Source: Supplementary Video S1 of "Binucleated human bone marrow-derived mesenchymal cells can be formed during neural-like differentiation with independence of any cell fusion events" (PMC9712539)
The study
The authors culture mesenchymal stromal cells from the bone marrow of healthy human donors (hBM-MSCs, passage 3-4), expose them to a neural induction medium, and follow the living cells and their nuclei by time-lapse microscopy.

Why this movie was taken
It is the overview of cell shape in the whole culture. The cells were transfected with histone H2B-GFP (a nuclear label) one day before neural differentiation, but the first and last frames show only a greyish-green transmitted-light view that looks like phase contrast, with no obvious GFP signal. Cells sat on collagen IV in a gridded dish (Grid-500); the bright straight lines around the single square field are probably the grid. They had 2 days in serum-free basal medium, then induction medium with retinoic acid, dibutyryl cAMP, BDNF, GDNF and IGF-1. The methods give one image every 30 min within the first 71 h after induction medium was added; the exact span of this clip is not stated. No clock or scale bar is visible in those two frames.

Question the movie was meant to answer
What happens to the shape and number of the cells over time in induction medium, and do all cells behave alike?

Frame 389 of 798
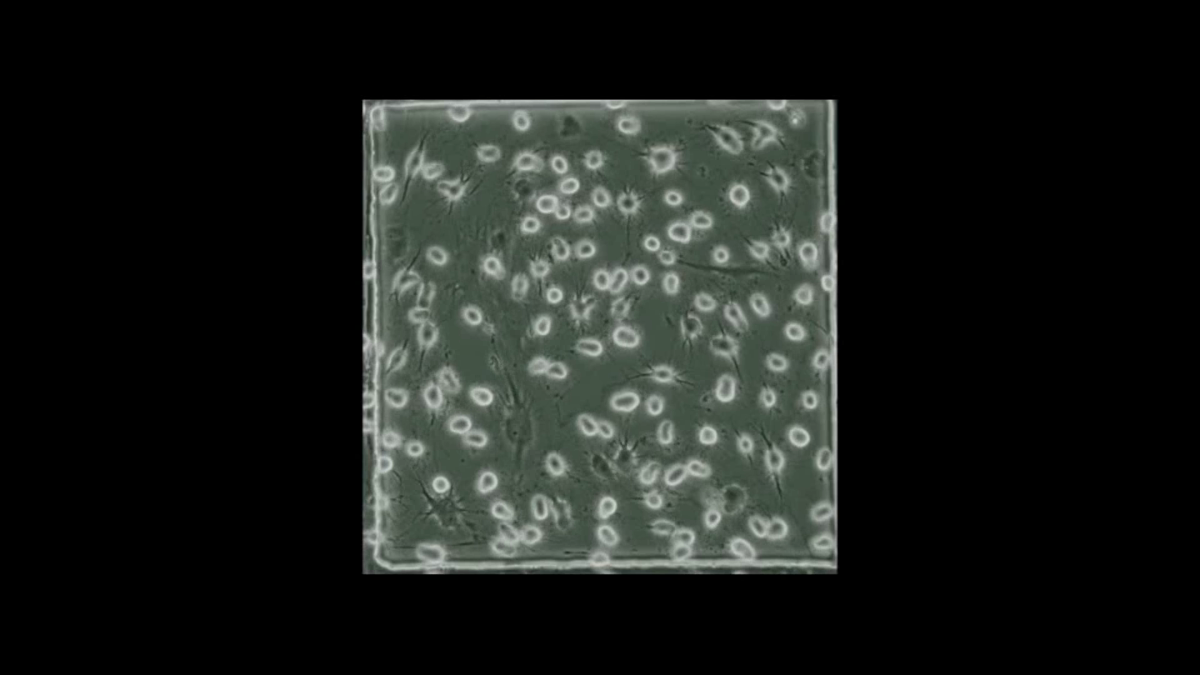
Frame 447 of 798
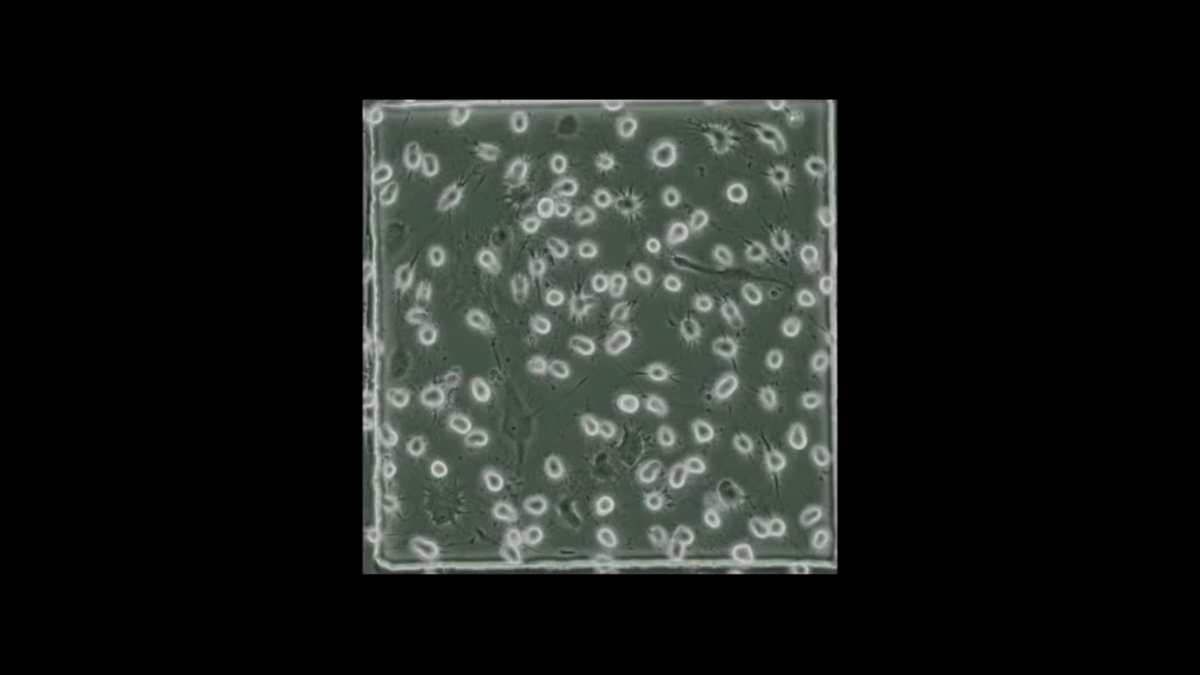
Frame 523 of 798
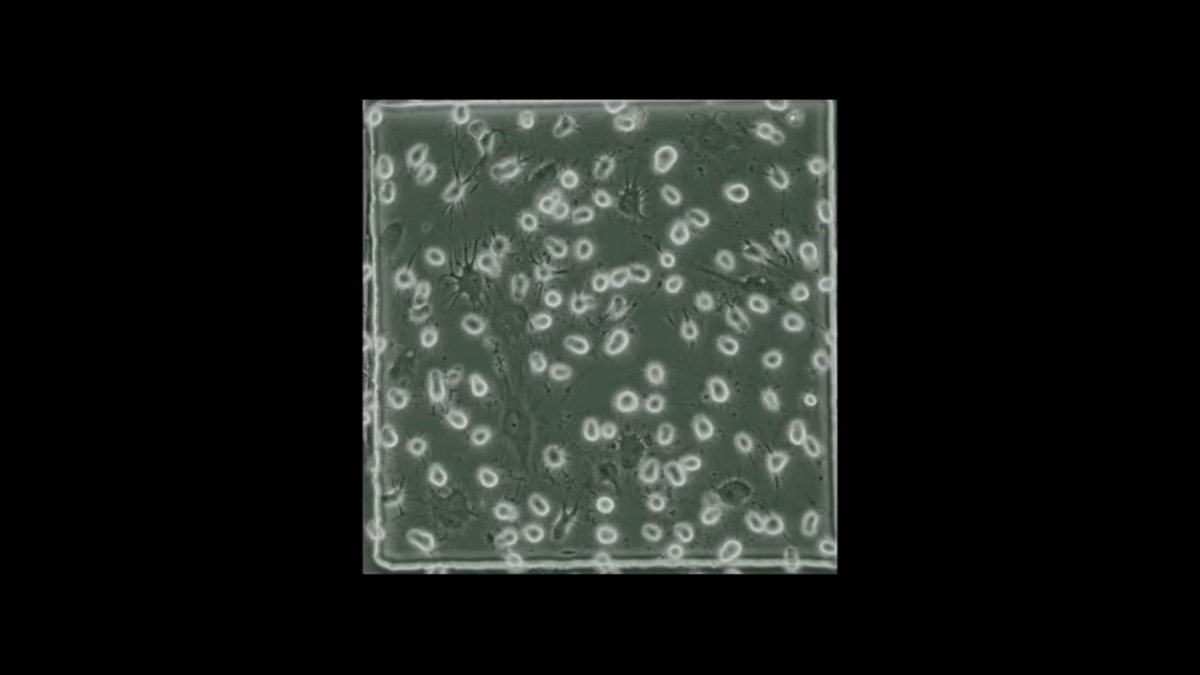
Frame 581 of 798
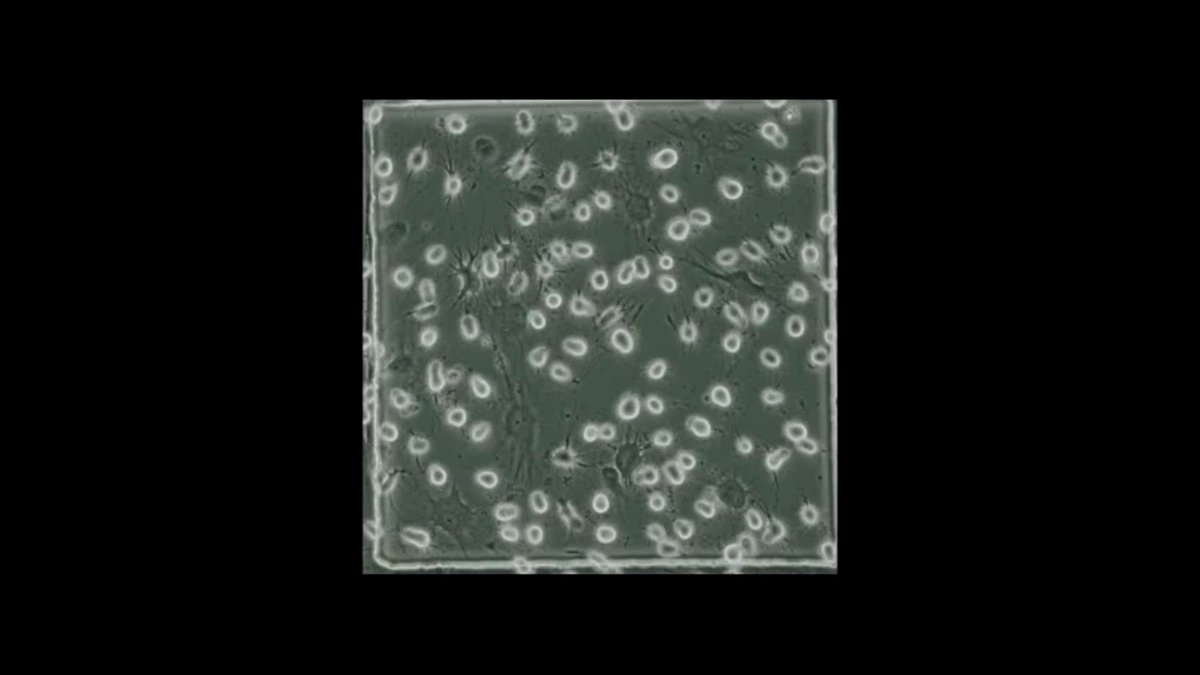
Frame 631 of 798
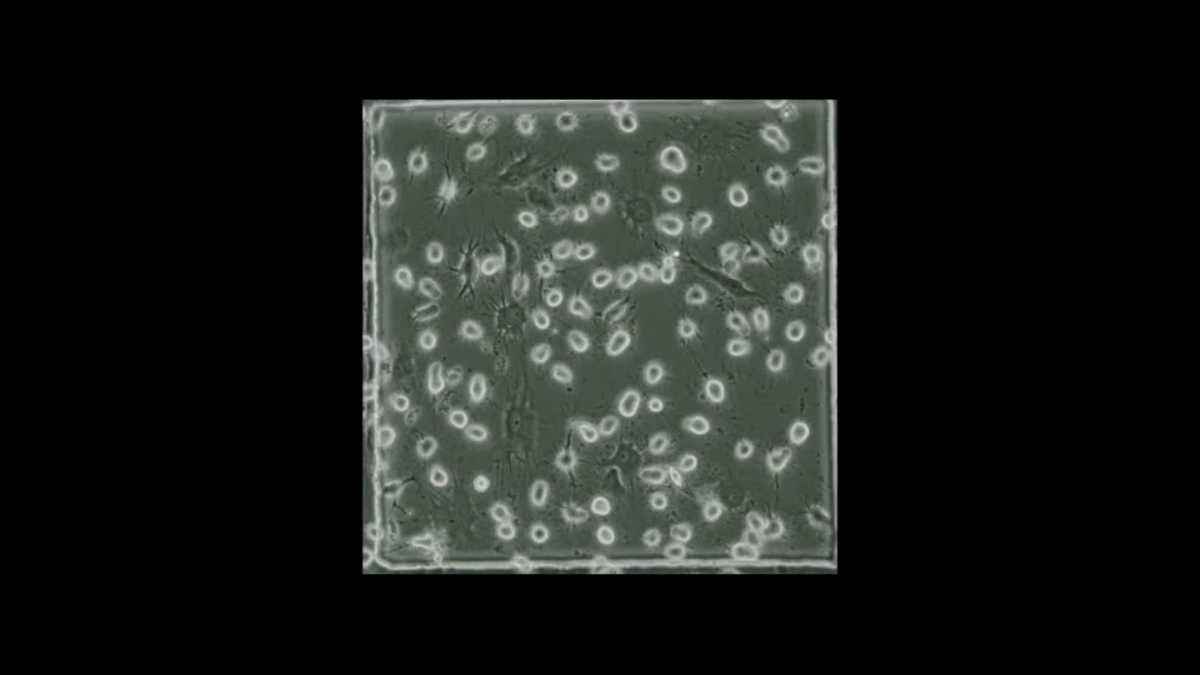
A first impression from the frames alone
One stationary cell cycles from round to star to invisible sheet, back to haloed star, then to sheet again. Seen: a compact spiky cell at 342 becomes a star by about 389, a darker star at 447 to 501, and a nearly invisible disc with a visible nucleus at about 569 to 637. It is a dark star again at 660, haloed and spiky at 673 to 697, dark at 751 and faded by 797. The notes describe these as separate events; they occupy one spot. Inference: this resembles a slow excitable switch between adhesion-led spreading and contraction, taking many hours and apparently unsynchronised with neighbours. Fewer than two full cycles are visible, so a true period is not established.

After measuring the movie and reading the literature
One cell balls up and flattens twice
Over two days in nerve-inducing medium, one bone-marrow cell staying in nearly the same place balled up, flattened out, pulled in again and flattened again, a to-and-fro that the authors already report for another cell in their Figure 3 and Video S5.

When marrow stromal cells enter neural induction medium, most pull in their edges and become bright balls in phase contrast. The reader said that one cell in Video S1 goes back and forth. It does, but its cause is untested: no contractility, adhesion or lineage marker, inhibitor or control was available.

The movie holds 97 distinct images at 30 min. The cell starts as a dark spread or spindle cell, gains its halo by about 7 h and keeps it. Halo is 72-75 grey levels at 17.5-20.5 h, is lost with one partial recovery, and lies between -1 and 6 at 33-38.5 h, when the cell is a flat disc with a visible nucleus. The disc then draws in between consecutive images; halo is 61-68 at 40.5-44 h and under 10 from 46 h. The states stay separate when the hand-traced centre and radius are varied. Drift is under a pixel, and neighbours keep their halos. Two cells taking turns is unlikely, but no nuclear label excludes it. The second compact state is a bilobed star, not a ball.

Counted cases are two cells in S1 and one in S5. The second S1 cell is haloed at 20-22.5 h, low and fluctuating (14-46) at 24.5-31 h, and haloed again from 31.5 h; its low phase is less complete. The S5 cell goes flat twice after rounding. Against generality, the nucleus-labelled S15 cell flattens at about 30-32 h and stays flat to 66 h, and S2 and S3 show no clear full repeat at 2 h viewing. My automatic screen missed the known event, so no frequency is given.

The two S1 cells are out of step. However, the named cell and the S5 cell both flatten near 30 h and pull in near 39 h of their clips, so a shared trigger is not excluded.

The source paper already says that cells 'rapidly and repeatedly switch lineages without cell division', with Fig. 3 and S5, and that cells differ in timing. Fig. 2 shows neurite growth in an arrowed cell that stays haloed. Only the two extra cells and their timings remain.

Reversible spreading and contraction is seen; adhesion and contractility under dibutyryl cAMP is inference. Known Rho pulses are subcellular with lags of seconds, and two unequal events make no period. The observation is real, ordinary for this paper, and scores low.

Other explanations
1) Two overlapping cells alternate: against, one disc and nucleus contract in place between consecutive images and neighbours are separately visible; no nuclear label, so not formally excluded. 4%.
2) Focus, exposure, drift or tracing error: against, neighbours keep their halos in the same images, background is steady, drift under 1 px, and the states stay separate when the centre and radius are varied. Under 1%.
3) Culture-wide trigger: for, the S1 named cell and the S5 cell both flatten near 30 h and pull in near 39 h of their clips, and the S15 cell also flattens near 30-32 h. Against, the second S1 cell is out of step and there is no single jump in frame-to-frame change at 30 or 39 h. 12%.
4) True lineage switching (authors' reading): no markers in these cells. 10-15%.
5) Damage or dying cell: against, it respreads twice and stays attached; for, debris and loss of haloed cells late on. 5-10% as a contributor.
6) Periodic excitable oscillator: unequal phases and two events give no period; S15 cell shows a single reversion. 8%.

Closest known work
Nearest: PMC9712539 (source paper, opened): same culture and same repeated flat/haloed reversal in one cell (Fig. 3, S5). Left as new: only two further individual cells in S1, their halo timings, and their lack of obvious synchrony.
PMC8187441 (same group, 2021, passages opened): human dental and marrow stem cells round up and then grow neurites; no repeated cycling in the passages read; not read whole.
PMC13646499 (passages opened): Rho-dependent contraction pulses in adherent mammalian cells, subcellular and with lags of seconds, unlike this hours-long whole-cell change; analogy only.
PMC7710677 (not opened, abstract only): contraction network whose oscillation depends on GEF-H1.
PMC3510439 (not opened, abstract only): cAMP/PKA acting through RhoA gives a neuroendocrine-like shape in prostate cancer cells; plausibility, not repetition.
PMC5125369 (not opened, opening only): cAMP-raising agents for neural induction of umbilical-cord MSCs.

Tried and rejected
First array load failed for memory. Automatic linking gave 244 tracks of four or more images but broke at collisions, so track ends are not switch counts. A screen of late track starts gave one clear extra case; most of the other 14 rows viewed were linking breaks or spiky cells that stayed haloed. The screen did not return the named cell's own re-haloing as a separate row, so it misses a known event and its negatives give no prevalence. Frame-to-frame change shows no single jump at 30 or 39 h marking a medium change. S2, S3 and S15 re-viewed larger, every 2 h: no clear full repeat; brief events between views would be missed. In S3 a spread spiky cell at lower left seems to become haloed at about 28-30 h; identity was not tracked, so not counted. The second S1 cell's trace is noisier and its low phase shallower than my first report implied.

